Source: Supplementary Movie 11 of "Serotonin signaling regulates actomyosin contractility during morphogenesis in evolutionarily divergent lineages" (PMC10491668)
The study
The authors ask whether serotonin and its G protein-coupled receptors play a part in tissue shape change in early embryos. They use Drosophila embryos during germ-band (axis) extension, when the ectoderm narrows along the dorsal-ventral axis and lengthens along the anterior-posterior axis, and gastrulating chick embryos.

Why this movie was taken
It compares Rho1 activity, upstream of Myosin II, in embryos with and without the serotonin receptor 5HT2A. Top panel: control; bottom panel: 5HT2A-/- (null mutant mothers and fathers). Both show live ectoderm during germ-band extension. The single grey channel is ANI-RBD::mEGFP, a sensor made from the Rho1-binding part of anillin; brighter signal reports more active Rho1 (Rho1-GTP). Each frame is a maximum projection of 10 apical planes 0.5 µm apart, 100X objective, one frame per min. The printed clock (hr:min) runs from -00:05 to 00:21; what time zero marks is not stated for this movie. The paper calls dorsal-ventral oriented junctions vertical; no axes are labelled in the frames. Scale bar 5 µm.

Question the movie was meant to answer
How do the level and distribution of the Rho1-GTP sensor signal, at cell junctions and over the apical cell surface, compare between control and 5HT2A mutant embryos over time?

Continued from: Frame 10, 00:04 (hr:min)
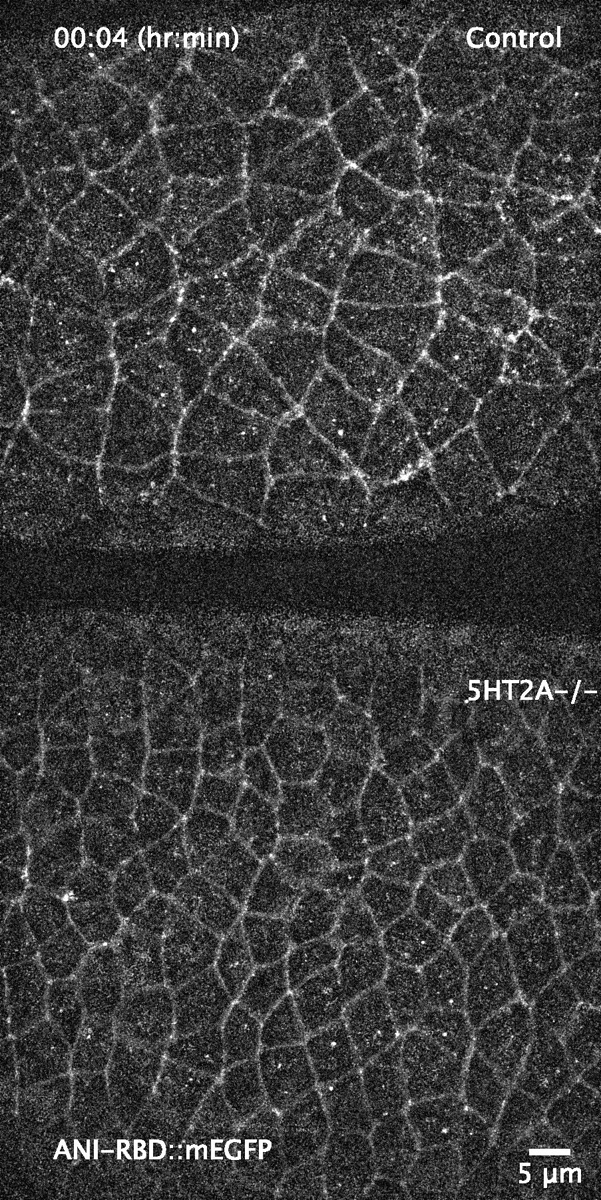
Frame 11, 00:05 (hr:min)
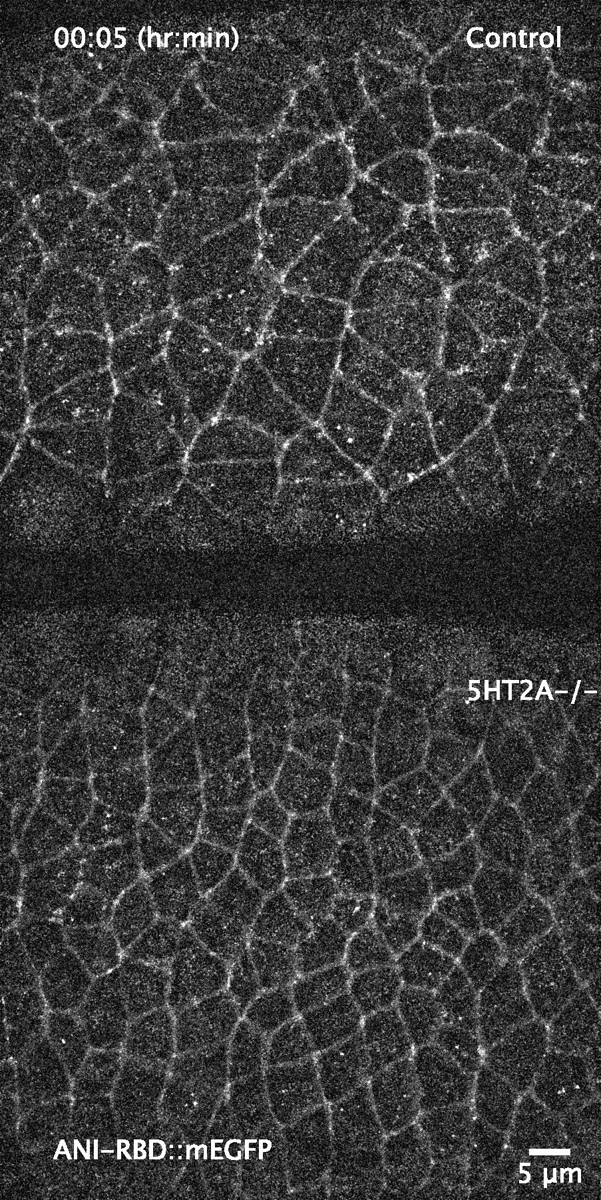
The control ectoderm is resetting its local Rho1 bursts while mostly keeping its existing contacts. The broad Rho1-GTP patch on the oblique border has thinned to a line with a single spot, and the crowd of puncta in the small neighbouring cell has dispersed. Loss within a minute fits short contractile pulses, though dispersal could partly reflect focus.

Next to the central cable, the transverse border between two cells has faded so far that the pair looks like one large rounded cell. A faint line still crosses it, so this is probably lower Rho1 activity or a focus change rather than fusion or exchange. The vertical borders flanking the pair stay bright, and new active Rho1 gathers into a compact spot on the short one, which may be slightly shorter. No neighbour exchange is complete.

The 5HT2A mutant's compact cluster has loosened into several separate spots beside the same cell, but it has not gone, so it is not clearly a transient burst. A loose group of puncta appears among central cells, while its junctions stay thin and weak.

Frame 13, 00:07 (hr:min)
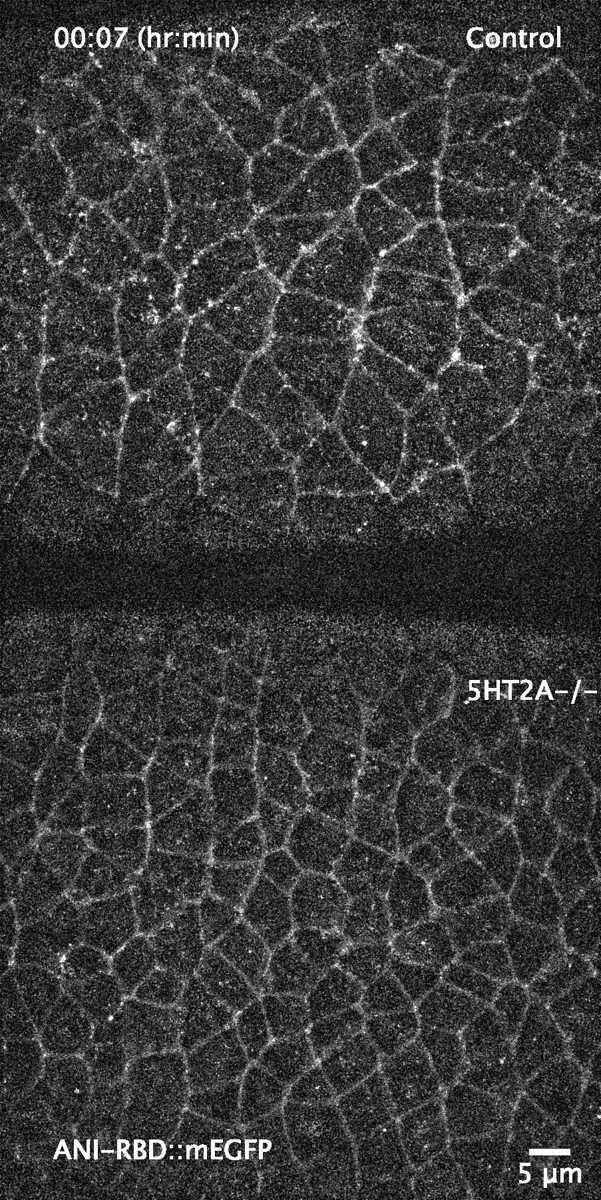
The control ectoderm is collapsing a vertical contact into a rosette while it concentrates active Rho1 on the cable beside it. The border between the pair of cells that looked merged is clear again by 00:06, so its fading was a dip in sensor signal or focus, not fusion. The short bright vertical border at one side of that pair, about 3 µm long at 00:04, has drawn into a single bright vertex by 00:07, where five or more borders converge. Sustained Rho1-GTP on this contact before and during its loss is what Myosin II-driven junction shrinkage predicts, though Myosin is not imaged.

At 00:06 sensor puncta spread over the apical surface of one of the pair. By 00:07 that haze has thinned, and a dense Rho1-GTP patch fills a short vertical stretch on the pair's other side, with the adjoining oblique border also bright. This order would fit medial activity being followed by junctional activation, but a single sequence cannot show that one feeds the other. No neighbour exchange is complete.

A compact burst in a cell nearer the field edge has also risen and largely dispersed within about two minutes.

The 5HT2A mutant has lost its loose central puncta and keeps thin, weak junctions. Its bright isolated cluster near the edge of the field persists.

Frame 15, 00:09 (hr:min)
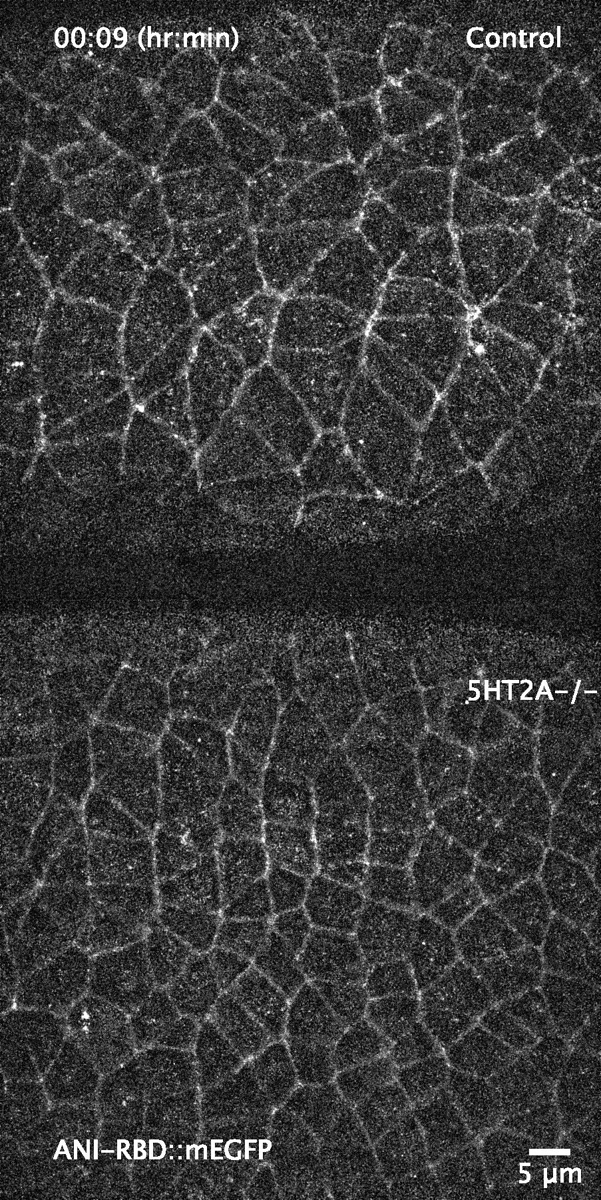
The control ectoderm is turning medial Rho1 bursts over within a minute or two while active Rho1 builds where borders meet the cables. In a cell flanking a central vertical cable, sensor puncta spread over the apical surface by 00:08, then drew together near one end by 00:09. The surface now looks somewhat smaller, as a medial contraction would produce. Its bright flanking vertical border kept about the same length, but the oblique contact at its corner shortened from about 3.5 to 2 µm, so the pull may be felt on one contact more than another.

Across the next cable, a haze of apical puncta was followed by dense Rho1-GTP at the vertex where a vertical contact had collapsed, and by a compact spot just beside the vertical border. This repeats the medial-then-junctional order, though not proof of flow. On the central cable, the earlier dense patch has relaxed into a bright line, and the contact under it has shrunk to about 1.5 µm without resolving.

The 5HT2A mutant shows dim parallel vertical lines with fainter transverse borders, as expected if polarity survives at a lower level. Its medial puncta remain sparse, and clustered in only a few cells.

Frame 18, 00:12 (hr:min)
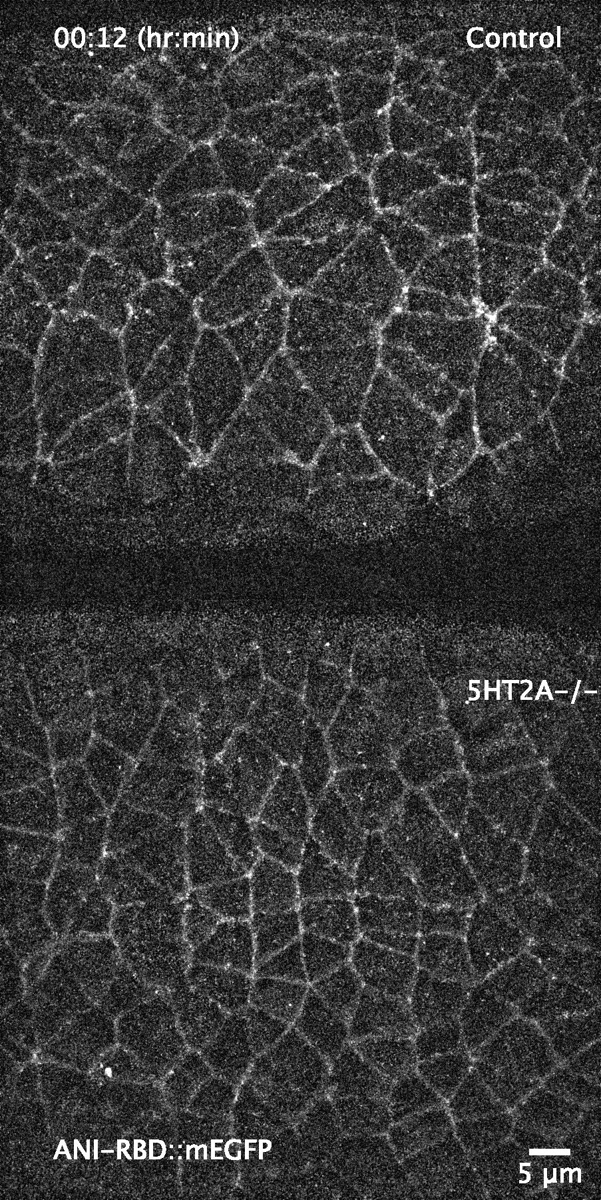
The control ectoderm keeps reactivating Rho1 at one site, the vertex where a vertical contact had collapsed and several borders converge. Dense active Rho1 there tightened to a compact spot at 00:10. By 00:11 it had thinned while puncta spread over the neighbouring apical surfaces. At 00:12 a larger dense patch covers the vertex and those surfaces are sparser. This is another medial-then-junctional sequence, and recurrence at one vertex suggests repeated contractile pulls on a rosette. Borders still radiate from it, so exchange there is unfinished.

Two columns away, the contact that measured about 6 µm at 00:01 is down to about 1.5 µm. Beside it, two cells that a short vertical contact once held apart now meet along a transverse contact about 1 µm long, so a neighbour exchange may be starting.

The 5HT2A mutant retains dim vertical polarity, weaker than at the start of the movie. A medial cluster from 00:09 vanished within a minute, and another beside a vertical border at 00:10 was equally brief, so pulses persist, only weaker and sparser. The bright cluster near the edge of the mutant field has lasted several minutes, so it is probably a vesicle or sensor aggregate rather than a Rho1 burst.

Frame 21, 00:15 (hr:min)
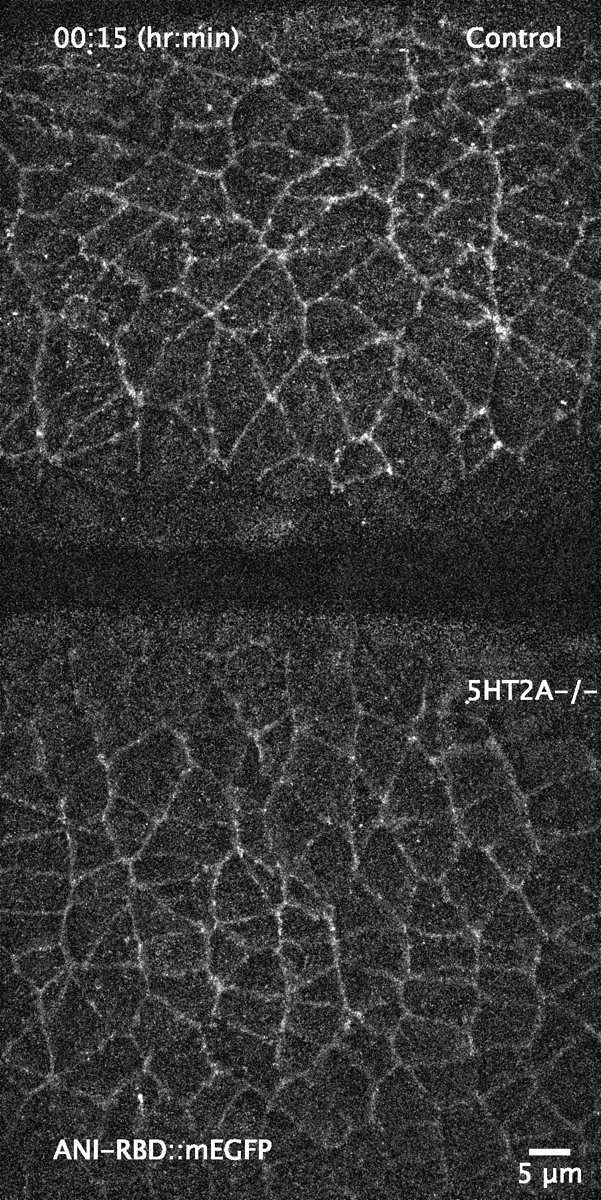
The control ectoderm has begun to exchange neighbours. In the column two away from the rosette, the transverse contact that was about 1 µm long at 00:12 has lengthened to about 3 µm, so two cells formerly separated by a wedge-shaped neighbour now share a border while that neighbour has withdrawn. In earlier germ-band work, such new contacts along the body axis are how the tissue lengthens.

Rho1 fires again at the rosette itself. Active Rho1 there shrank by 00:13, rebuilt as a beaded patch on the vertex and adjoining cable by 00:14, and tightened to a smaller spot at 00:15. Repeated activation in the same place supports intermittent pulling, yet the wedge-shaped cell still touches the cable. Between the central cables, one previously faint transverse border now glows beside a vertical border that kept about the same length. Across the field, transverse borders now carry about as much sensor as vertical ones, so the early polarity has largely gone. Puncta also gather in one rounded cell, probably a new medial pulse.

The 5HT2A mutant has two short cable stretches that are bright and beaded at 00:15, after a brief brightening at a vertex at 00:13. Polarised activation therefore survives without the receptor, but without the control's dense recurrent patches. The persistent mutant spot has dwindled yet remains.

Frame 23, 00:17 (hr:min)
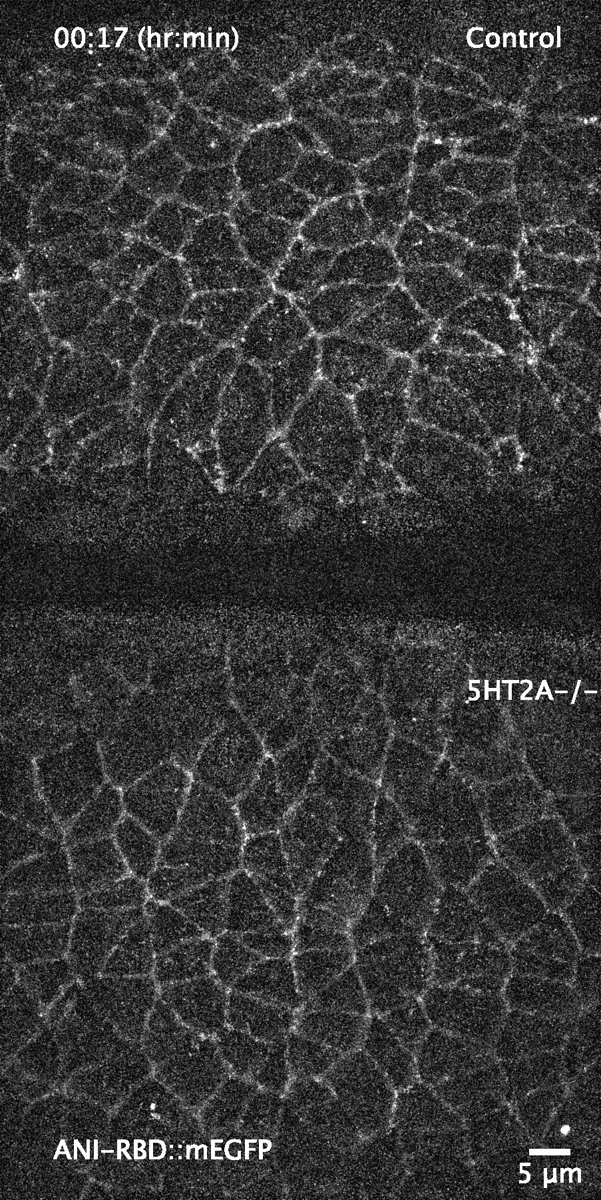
The control ectoderm is resolving its rosette. At 00:16 the vertex signal fell while a transverse border running toward it brightened, with a dense Rho1-GTP patch at the tip of the wedge-shaped cell. That tip now stands about 3 µm away from the cable, and a faint line bridges the gap, so the cells above and below the wedge appear to have met there. This would complete the loss of contact that began when the vertical border collapsed at 00:07, though the new contact is dim. Puncta filled the apical surface of a nearby cell beside the cable at 00:16. By 00:17 that surface was sparser and the beaded sensor had returned to the vertex and the adjoining cable, another medial-then-junctional sequence. In the central cable, one vertical border is about a fifth shorter over the two minutes, fitting slow, stepwise contraction. The glowing transverse border from 00:15 has faded.

The 5HT2A mutant keeps one beaded vertical cable throughout, while the neighbouring one dims and a small cluster at 00:16 vanishes. Polarity thus persists, but bursts remain small. Its cells now look about as large as control cells, so the smaller apical area I noted earlier cannot alone explain the weaker signal.

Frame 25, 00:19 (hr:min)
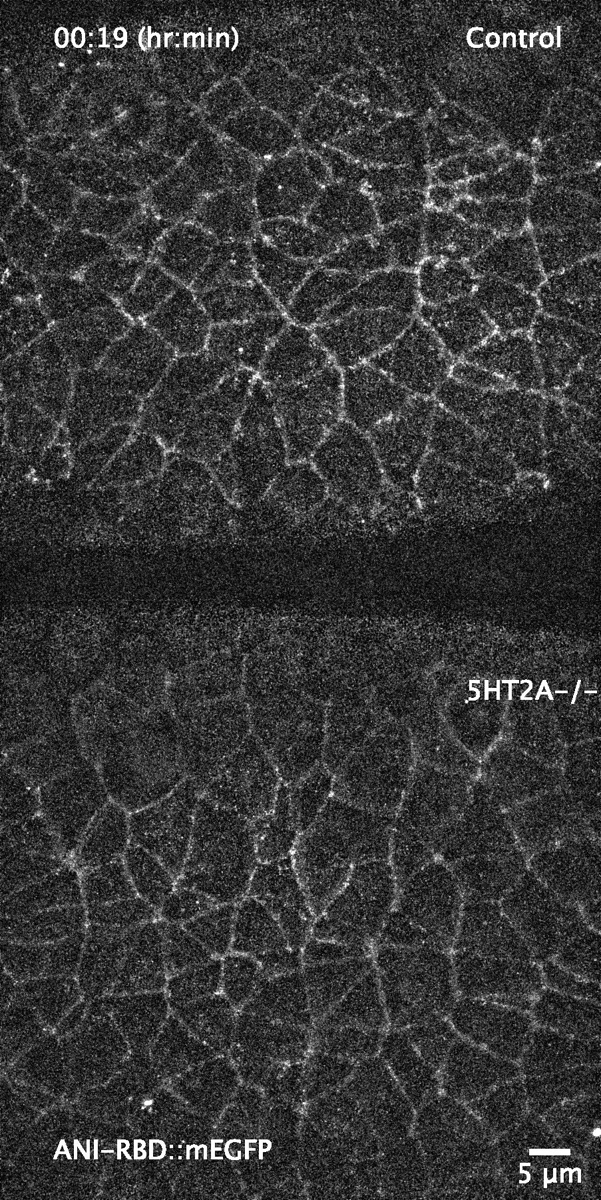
The control ectoderm hands its strongest Rho1 activity from one vertical cable to the next as its neighbour exchanges settle. At the former rosette, active Rho1 tightens into a dense patch on the cable at 00:18 and is largely gone by 00:19. A transverse border about 3 µm long then joins the cable to the withdrawn wedge-shaped cell, so that cell has lost its contact. The other new transverse contact, two columns away, is also still there at about 3 to 4 µm, so these exchanges have held.

On the neighbouring cable, a vertical stretch brightens without shortening, so active Rho1 may again precede any contraction or oppose tension from neighbours. The cell bordering this stretch carries a faint apical haze at 00:18. By 00:19 dense puncta line its edges and its surface looks smaller, fitting a medial pulse that ends at the junctions. Further along the cable, Rho1-GTP also gathers around a group of small apical surfaces.

The 5HT2A mutant's beaded cable has dimmed, so its bright cables are not stable either. Weaker vertical lines persist, with fine beads around one small cell and a short transverse border. Local activation thus still moves between junctions without the receptor, but remains weaker than in the control.

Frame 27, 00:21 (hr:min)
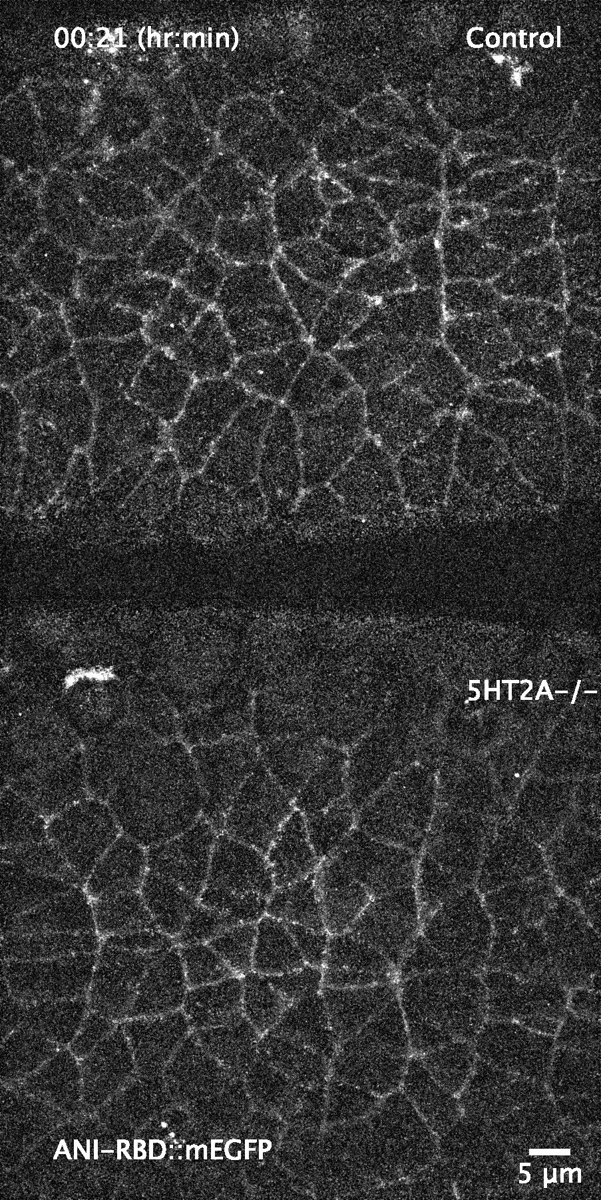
The control's vertical cable beside the recently contracted cell now appears to be under coordinated tension. The dense puncta lining that cell have dispersed by 00:20 and its surface has widened, as expected when a medial pulse relaxes. Meanwhile, the kinked cable straightens into a nearly continuous Rho1-GTP line and stays straight at 00:21, when compact spots form on it. Straightening probably reflects Myosin II pulling across linked junctions, as reported for parasegment and other boundary cables in the germ band (PMC4915814), though tissue movement could contribute. The new transverse contact formed by neighbour exchange is still about 4 µm long at 00:20.

At the edge of the control field, a rounded cell's broad band of sensor at 00:20 condenses into a bright bar by 00:21. In the mutant, a rounded cell shows a faint band at 00:20 and a very bright bar about 6 µm wide at 00:21. These are probably cytokinetic rings, in which Rho1 is activated by Pebble (PMC10238489), a separate route from the one tested here.

The 5HT2A mutant also keeps vertical lines, and active Rho1 beads around a small central cell and nearby transverse borders. Its deficit is therefore probably quantitative: polarity persists, but dense bursts are weaker and rarer than in the control. One embryo per genotype cannot establish how large that difference is.

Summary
In the germ-band ectoderm, Rho1-GTP activates Rok and Myosin II, which in earlier work shorten vertical junctions so that cells exchange neighbours and the tissue lengthens. Here the control ectoderm began with active Rho1 in vertical cables and many apical puncta (-00:05). Medial clusters appeared and dispersed within one or two minutes; two pulsing cells shrank apically by a third or more by -00:02 and then partly re-expanded. Polarity across the field fell from -00:01 and was nearly gone by 00:13, as transverse borders caught up with vertical ones. One vertical contact about 3 µm long collapsed into a rosette by 00:07, which then flashed with Rho1-GTP until 00:18. A new transverse contact grew two columns away from 00:12, and the rosette appeared to resolve at 00:16 to 00:19, so two neighbour exchanges took place. A neighbouring cable then straightened (00:20 to 00:21), probably under tension. The 5HT2A mutant had dimmer junctions that were already polarised at -00:05 and became less so with time. It showed small, brief clusters, so its Rho1 activity was reduced rather than absent.

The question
The movie answers this partly. At the start, control vertical junctions carry roughly a quarter more sensor than mutant ones, and control apical surfaces hold more puncta and clusters. At 00:12 the control has a dense junctional patch with no mutant equivalent. The difference is mainly one of level: mutant vertical junctions also exceed transverse ones, and I could not show that mutant polarity is proportionally weaker. By 00:15 to 00:21 the junctional difference is much smaller and puncta have thinned in both. This fits 5HT2A promoting Rho1 activation at junctions and over the apical surface, and matches the companion Myosin II movie, where mutant signal is lower but cables remain. However, there is one embryo per genotype, and stage, focus, bleaching and sensor expression may differ. The mutant sheet kept sliding about 3 µm per minute along its cables until about 00:11, whereas the control had slowed to about 1 µm per minute by 00:04, so stage or mounting may not match. Mutant cells were also smaller at first.

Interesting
Active Rho1 returned repeatedly to the rosette where a vertical contact had collapsed (00:07 to 00:18), until the cell there appeared to leave the cable. Tension or persistent local signalling may re-trigger it. I am fairly sure of the recurrence and the collapse, moderately sure of the resolution because the new contact is dim, and unsure of the cause. Laser-cutting adjoining junctions, with Myosin II and E-cadherin imaged alongside, would test this.

Apical puncta often preceded junctional Rho1-GTP (00:06 to 00:17), suggesting flow or sequential activation. My confidence is moderate, since one-minute sampling cannot show movement. Imaging every few seconds, with cross-correlation of medial and junctional signal in both genotypes, would distinguish these; a membrane or endosome marker would identify vesicles, including the mutant spot that persisted from 00:04.

At 00:20 to 00:21 rounded cells near the field edge in both embryos show a broad band that becomes a bright bar. The gain-of-function companion movie shows the same at 00:19 to 00:20 in both its embryos. These are probably cytokinetic rings, where Rho1 is activated through Pebble (PMC10238489), implying that division-linked activation does not need 5HT2A. My confidence is moderate because no furrow was followed to completion. Histone and membrane markers would confirm it.

